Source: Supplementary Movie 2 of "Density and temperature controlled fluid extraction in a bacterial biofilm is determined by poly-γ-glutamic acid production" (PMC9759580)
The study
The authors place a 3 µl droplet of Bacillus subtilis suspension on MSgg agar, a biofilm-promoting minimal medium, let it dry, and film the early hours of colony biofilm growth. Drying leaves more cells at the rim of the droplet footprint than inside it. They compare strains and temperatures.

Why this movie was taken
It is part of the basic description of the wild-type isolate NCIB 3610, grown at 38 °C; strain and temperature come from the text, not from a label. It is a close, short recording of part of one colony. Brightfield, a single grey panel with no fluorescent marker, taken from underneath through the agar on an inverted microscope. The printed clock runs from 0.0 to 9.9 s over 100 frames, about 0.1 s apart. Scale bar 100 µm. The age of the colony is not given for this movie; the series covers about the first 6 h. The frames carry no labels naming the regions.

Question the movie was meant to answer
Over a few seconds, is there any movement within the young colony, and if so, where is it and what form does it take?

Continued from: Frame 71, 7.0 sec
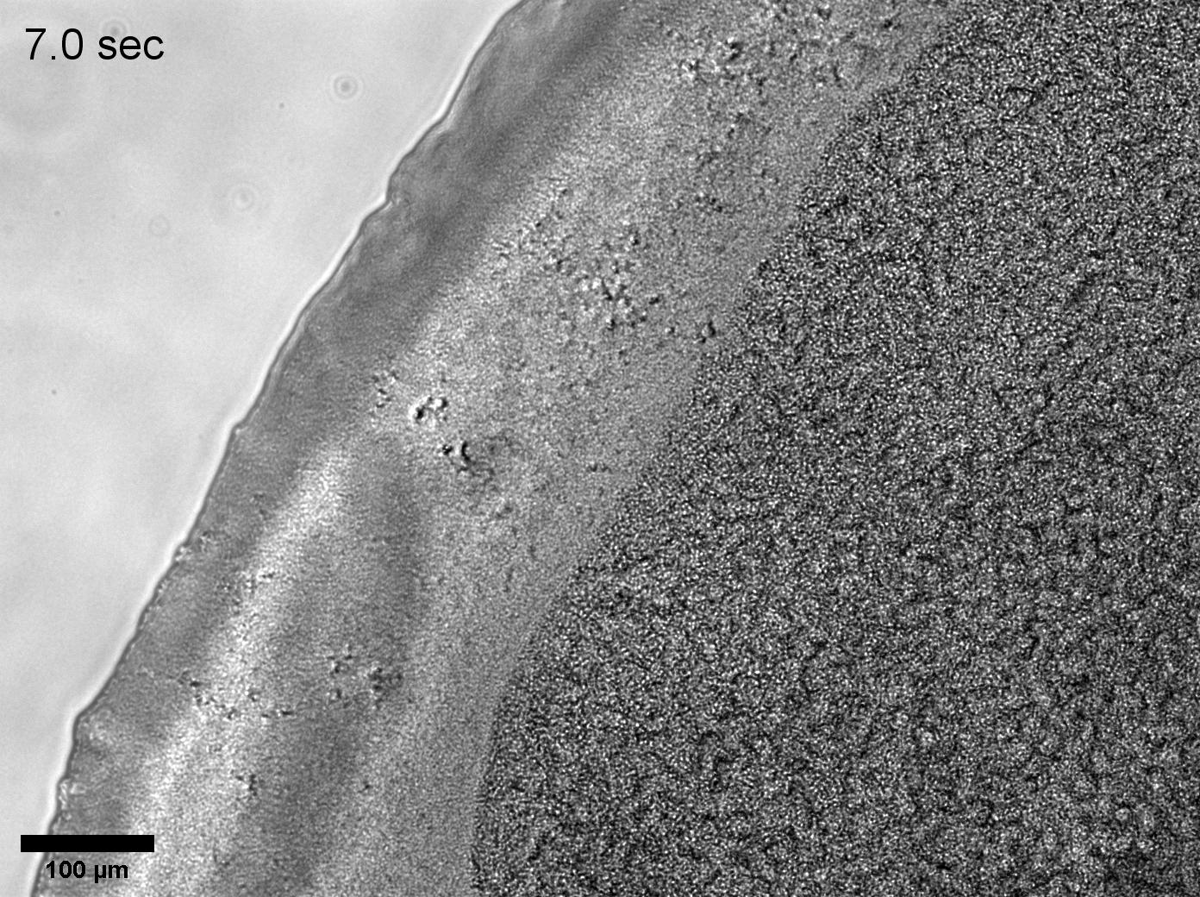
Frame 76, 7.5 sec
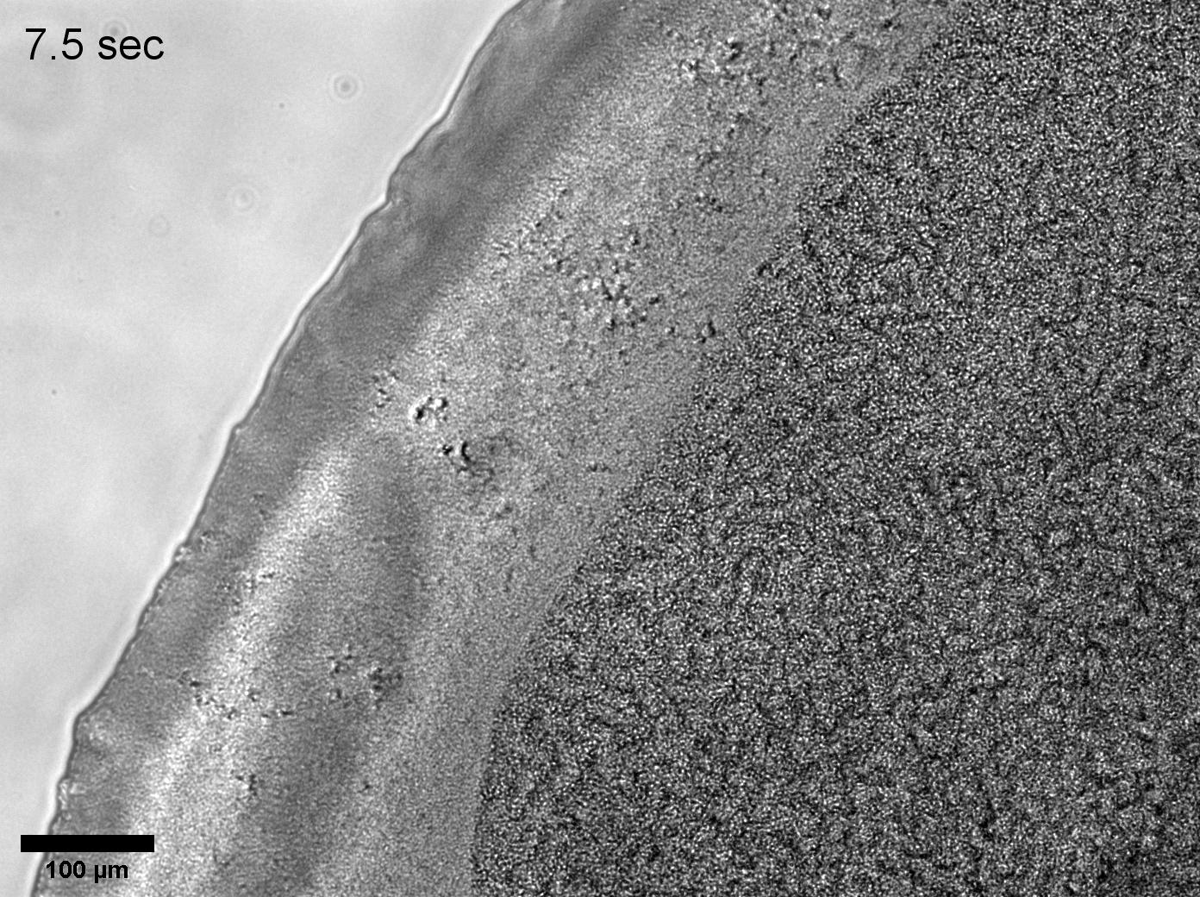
The interior cells keep reshuffling without slowing, and no wider order appears. Most form fine, shifting grain with short, scattered dark streaks. An upright one deep in the interior is distinct at 7.3 s and lost by 7.4 s, while a roughly level one becomes distinct nearby at 7.4 s and is still recognisable at 7.5 s.

A small dark knot, about 20 µm across, outlasts these neighbours, staying in nearly the same place from 7.1 to 7.5 s while its outline changes. The cells around it drift at about 3 µm/s and shift only about a micrometre in that time, so the knot need not be stuck to remain in place. It may be a brief crowd of cells with little common direction. By contrast, a swirl about 80 µm inside the boundary carries cells around it at nearly 7 µm/s, among the fastest seen, so drift differs strongly between neighbourhoods.

The rim's clusters and the boundary remain fixed, so motility is still confined to the interior.

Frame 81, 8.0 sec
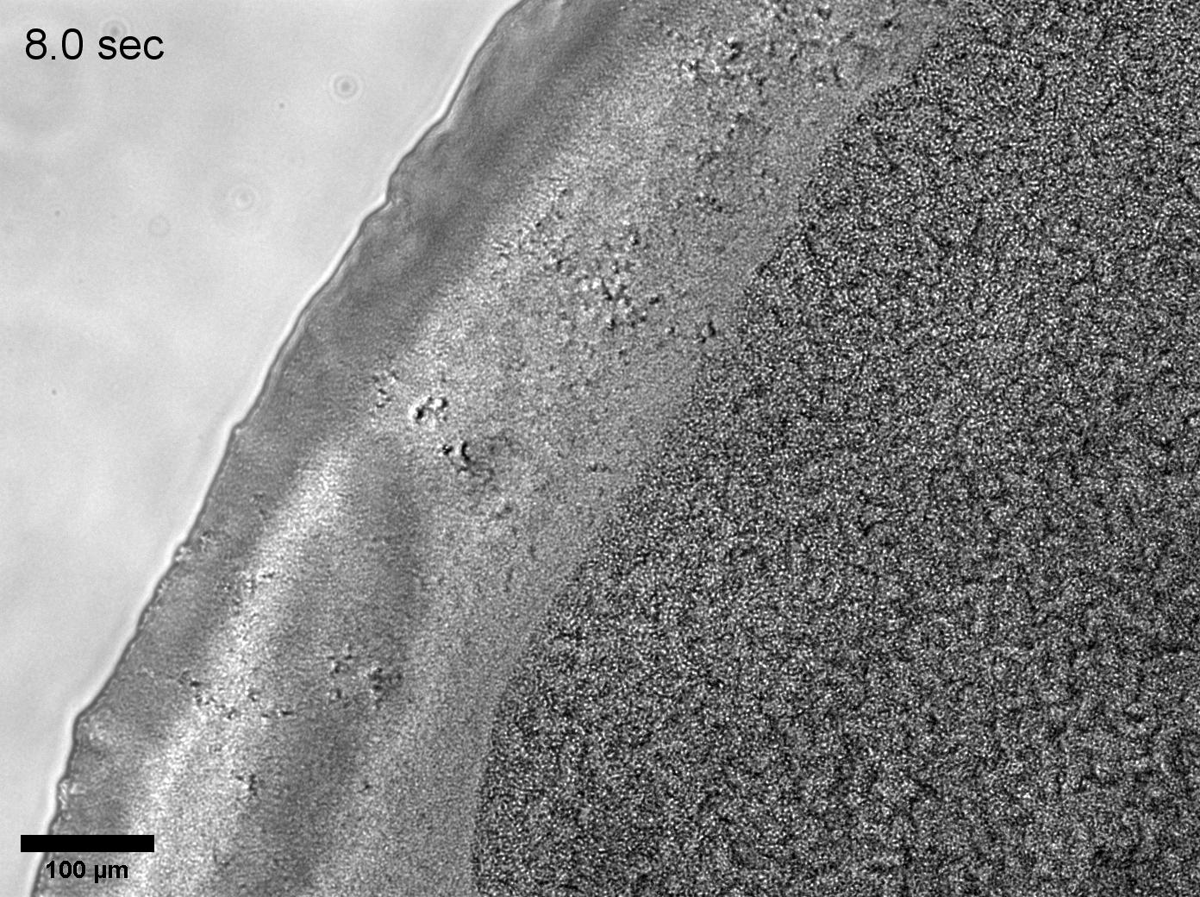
The interior cells stay in the same active state, with groups changing shape and no wider order. A few straight streaks deep in the interior at 7.5 s are lost within about 0.1–0.2 s. Curved groups follow, including a small arc some 20–25 µm long that is distinct at 7.9 s and no longer recognisable at 8.0 s. Curved groups would be expected if crowded rods turn as they collide, or are bent by flow from their neighbours' flagella; the images cannot separate these.

At the boundary, a small dark cluster keeps its place while the grain just inside it changes. Motion ends sharply, within about 15–20 µm, but it also weakens before it ends. Groups drift at only 1–2 µm/s in the last few tens of micrometres and reach about 4 µm/s more than 100 µm inside. A sharp stop suggests a change in attachment, crowding or free liquid; the slow zone before it probably reflects drag from the immobile cells, a thinner film or rising density toward the rim. The rim remains still.

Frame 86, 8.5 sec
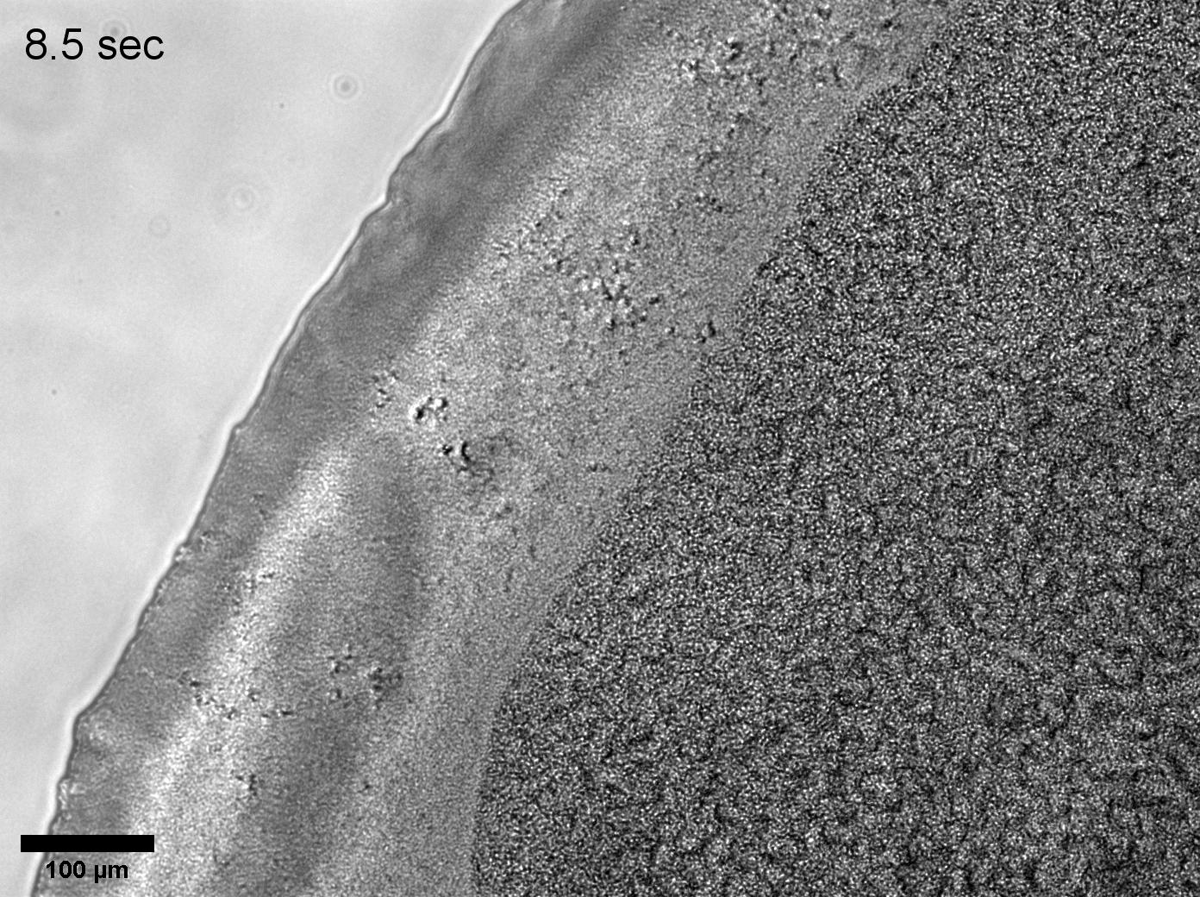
The interior cells stay in the same active state of small, shifting swirls, with no slowing. Deep in the interior, a roughly level streak about 30 µm long is distinct at 8.1 s and still recognisable at 8.2 s. A second, angled group stands out at 8.2 s and weakens over the next few tenths of a second. By 8.5 s short, bent streaks remain scattered among fine, shifting grain.

Complete swirls can be traced in the drift of the grain, typically 35–70 µm wide and turning either way in equal numbers. One about 230 µm inside the boundary has kept its sense since about 6.7 s, though most last well under a second. In other work, freely swimming dense *B. subtilis* moves together over about 45 µm at 50–60 µm/s (PMC6203773). Here cells act together over about half that distance and drift more than ten times slower, so this looks like the same kind of collective motion, strongly slowed. It could still stir nutrients and oxygen locally, though neither was measured.

The rim's clusters and the boundary remain fixed.

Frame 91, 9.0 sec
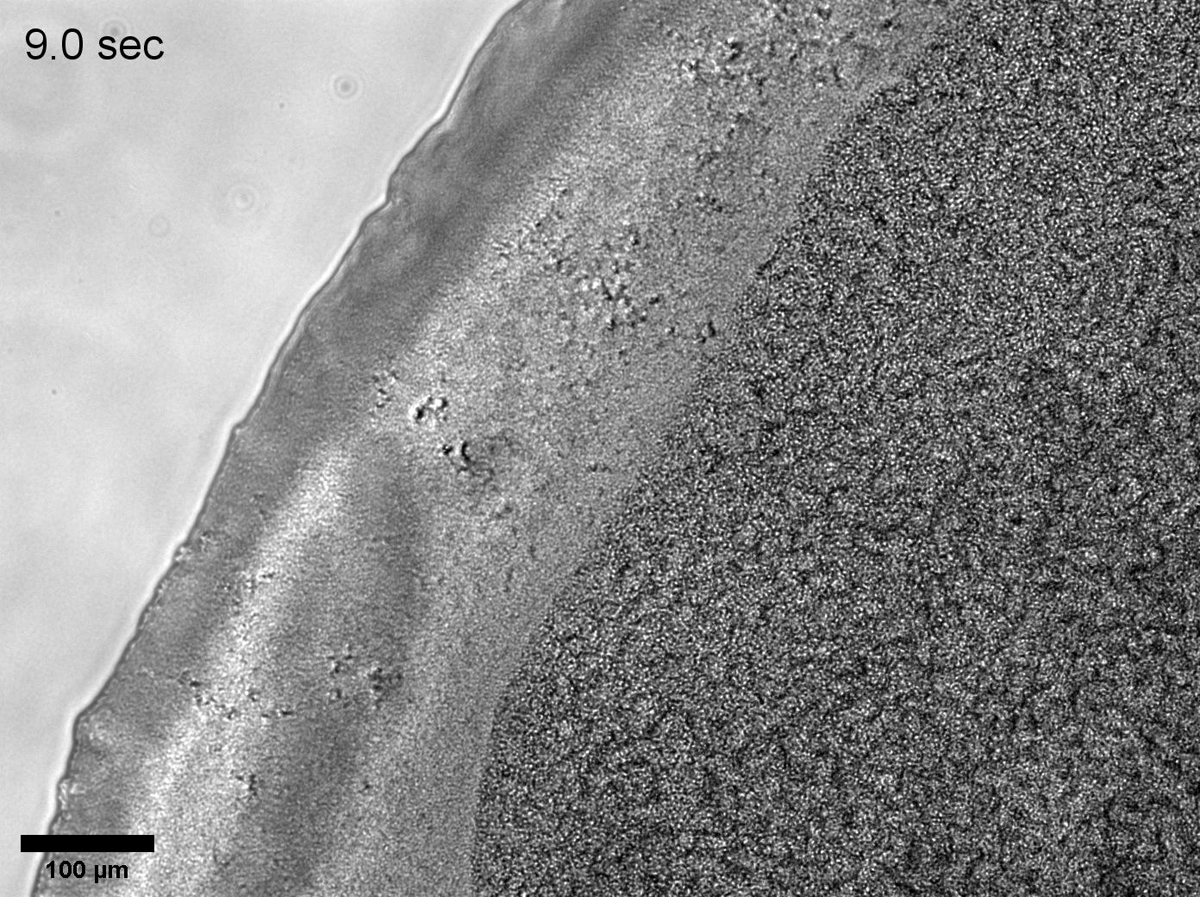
The interior cells keep swimming and regrouping, again without a common heading. Deep in the interior, a curved group about 30 µm across holds its place from 8.7 to 8.8 s and has lost its outline by 9.0 s. Nearby, an upright streak at 8.7 s becomes a more compact knot at 8.8 s. A change of shape in place suggests cells turning and jostling within the group rather than a pack swimming off, although individual cells cannot be followed. About 90 µm inside the boundary, a swirl carries cells around it at about 6 µm/s.

The swimmers' position also bears on what their motility does. In other work, *B. subtilis* swarms spread with highly motile cells at the front (PMC10686836). Here an immobile rim separates the swimmers from bare agar, and the outer edge does not visibly advance in this half second, though slow spreading would not show. Their movement therefore probably mixes the interior rather than driving expansion. The rim's clusters and inner boundary remain fixed.

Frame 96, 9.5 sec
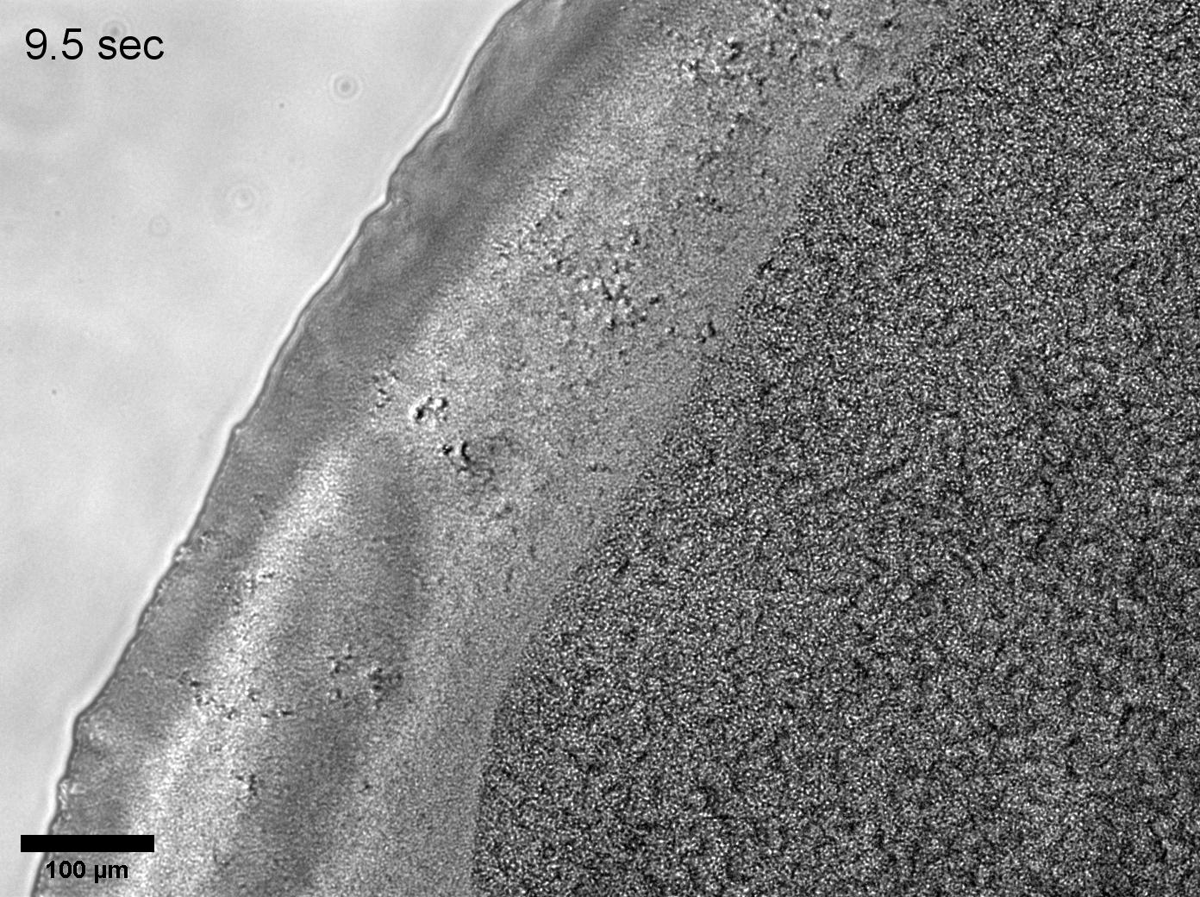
The swimmers are still active after nearly ten seconds, and their groups again re-form in place without joining into a stream. Deep in the interior, a compact knot about 15–20 µm across stays put from 9.2 to 9.4 s and is lost by 9.5 s. A hooked group is clearest at 9.2–9.3 s and then weakens.

About 150 µm inside the boundary, a faint slanting streak appears around 9.3 s and is longer and fairly straight by 9.5 s, reaching roughly 50 µm. It is not clearly a lane of moving cells or a seam between opposing groups: the grain beside it drifts at only about 2 µm/s, with no jet along it and no strong shear across it. Cells may simply have lined up there for a moment, or a line of gaps or piled-up cells may have formed, which brightfield cannot separate. Drift elsewhere keeps its usual pace and remains divided into small swirls.

The rim's clusters and the boundary remain fixed, even as the interior keeps mixing beside them.

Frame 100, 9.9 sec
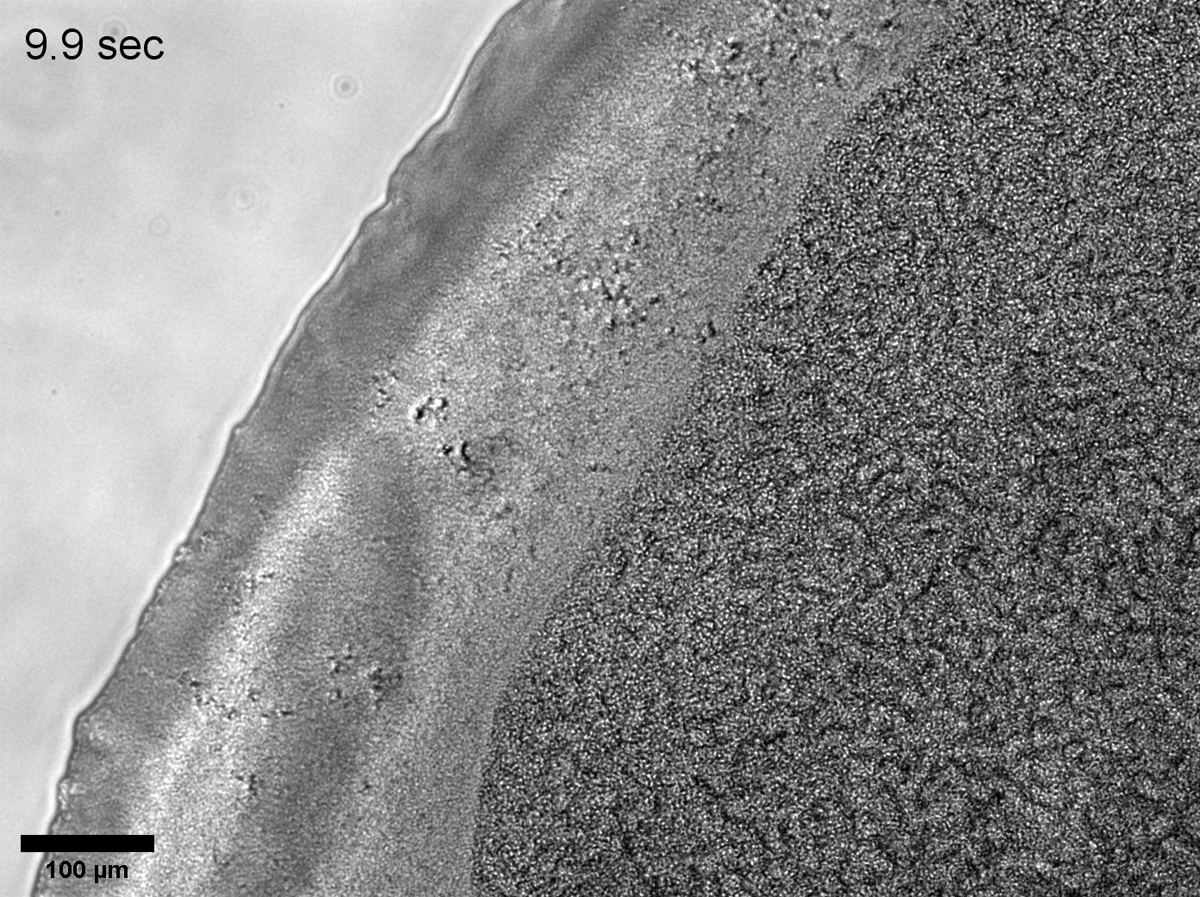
The swimmers end the recording as active as they began, still drifting at 3–4 µm/s in small swirls. Short, curved dark streaks form and vanish across the interior, but they are no more abundant than usual, so nothing suggests that wider order is building. The long slanting streak did not grow into a lane: by 9.7 s only a piece of about 20 µm remained, which stayed in place and had become part of an arc by 9.9 s. A V-shaped group nearby, distinct at 9.6–9.7 s, was lost by 9.8 s. Collisions and turning probably keep breaking up such groups.

Over ten seconds, then, motility is confined to the interior and takes the form of slow, local swirls whose drifts nearly cancel, while the grain reshuffles within tenths of a second. The rim never visibly moves, probably because its cells are jammed, attached or non-motile; this movie cannot say which.

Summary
The young colony contains two populations in different physical states. Interior cells move from start to finish (0.0–9.9 s), probably as flagellated rods swimming in a dense, wet layer. Neighbouring grain drifts together over about 20 µm, typically at 3–4 µm/s and at most around 11 µm/s, in small swirls some 35–70 µm wide that turn either way. Most swirls fade within a second; a few last 2–4 s, too short at this pace for a full turn. Within the flow, dark streaks a few tens of micrometres long form and vanish in a few tenths of a second. They do not mark the fastest flow or the seams between swirls, so they may be alignments, gaps or brief pile-ups. The overall pace stays steady. Streaks became about a fifth more common deep in the interior after 5.3 s, but no bout of order swept the whole interior. Broad dark regions deep inside held their places for seconds and had largely dispersed by about 7 s.

The rim, roughly 250–300 µm wide, kept its clusters, inner boundary and outer edge in place throughout. Its cells are probably jammed, attached or non-motile. The swimmers therefore probably mix the interior but did not visibly push the colony outward.

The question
Yes, there is movement, confined to the interior. It takes the form of slow, short-lived swirls and continual local rearrangement without a common heading: the net drift of the interior is only a few tenths of a micrometre per second. The rim shows no visible movement.

The movie answers "whether" and "where" clearly: the interior grain is largely replaced within half a second, while beyond about 15 µm into the rim the image changes no more from moment to moment than bare agar. It answers "what form" well for groups, whose drift can be measured, but not for single cells, which may move faster than the grain they form. Flagellar swimming is inferred, since the movie has no non-motile control.

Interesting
1. Mobility ends within about 15–20 µm of the inner boundary, but the flow weakens well before that: about 4 µm/s more than 100 µm inside, and only 1–2 µm/s in the last few tens of micrometres. The profile is fairly certain; its cause is not. The sharp stop could mark a threshold in crowding, free liquid, attachment or motility gene expression, and the slow zone drag or a thinning film. Test: image a flagellin (*hag*) reporter and a matrix (*tapA*) reporter together, vary droplet density, and add liquid locally to see whether rim cells resume swimming.

2. The collective motion is more than ten times slower than the 50–60 µm/s reported for dense *B. subtilis* suspensions, and extends over about half the 45 µm found there (PMC6203773). Crowding, drag on the agar or early matrix could slow it, or faster single cells may be averaged out. Confidence in the slow group drift is high, in its cause low. Test: track sparse fluorescent cells at high speed, and compare a matrix mutant and a flagellum mutant.

3. Dark regions deep in the interior gather and disperse over several seconds while the rim's sharpness stays constant, so they are probably crowds or pile-ups of cells rather than fixed unevenness or focus. They resemble the jams and islands described in swarms before biofilm formation (PMC7963483), but left no visible lasting aggregate here. Confidence is moderate. Test: map layer thickness by confocal imaging or interferometry, and ask whether longer-lived ones switch on matrix genes.

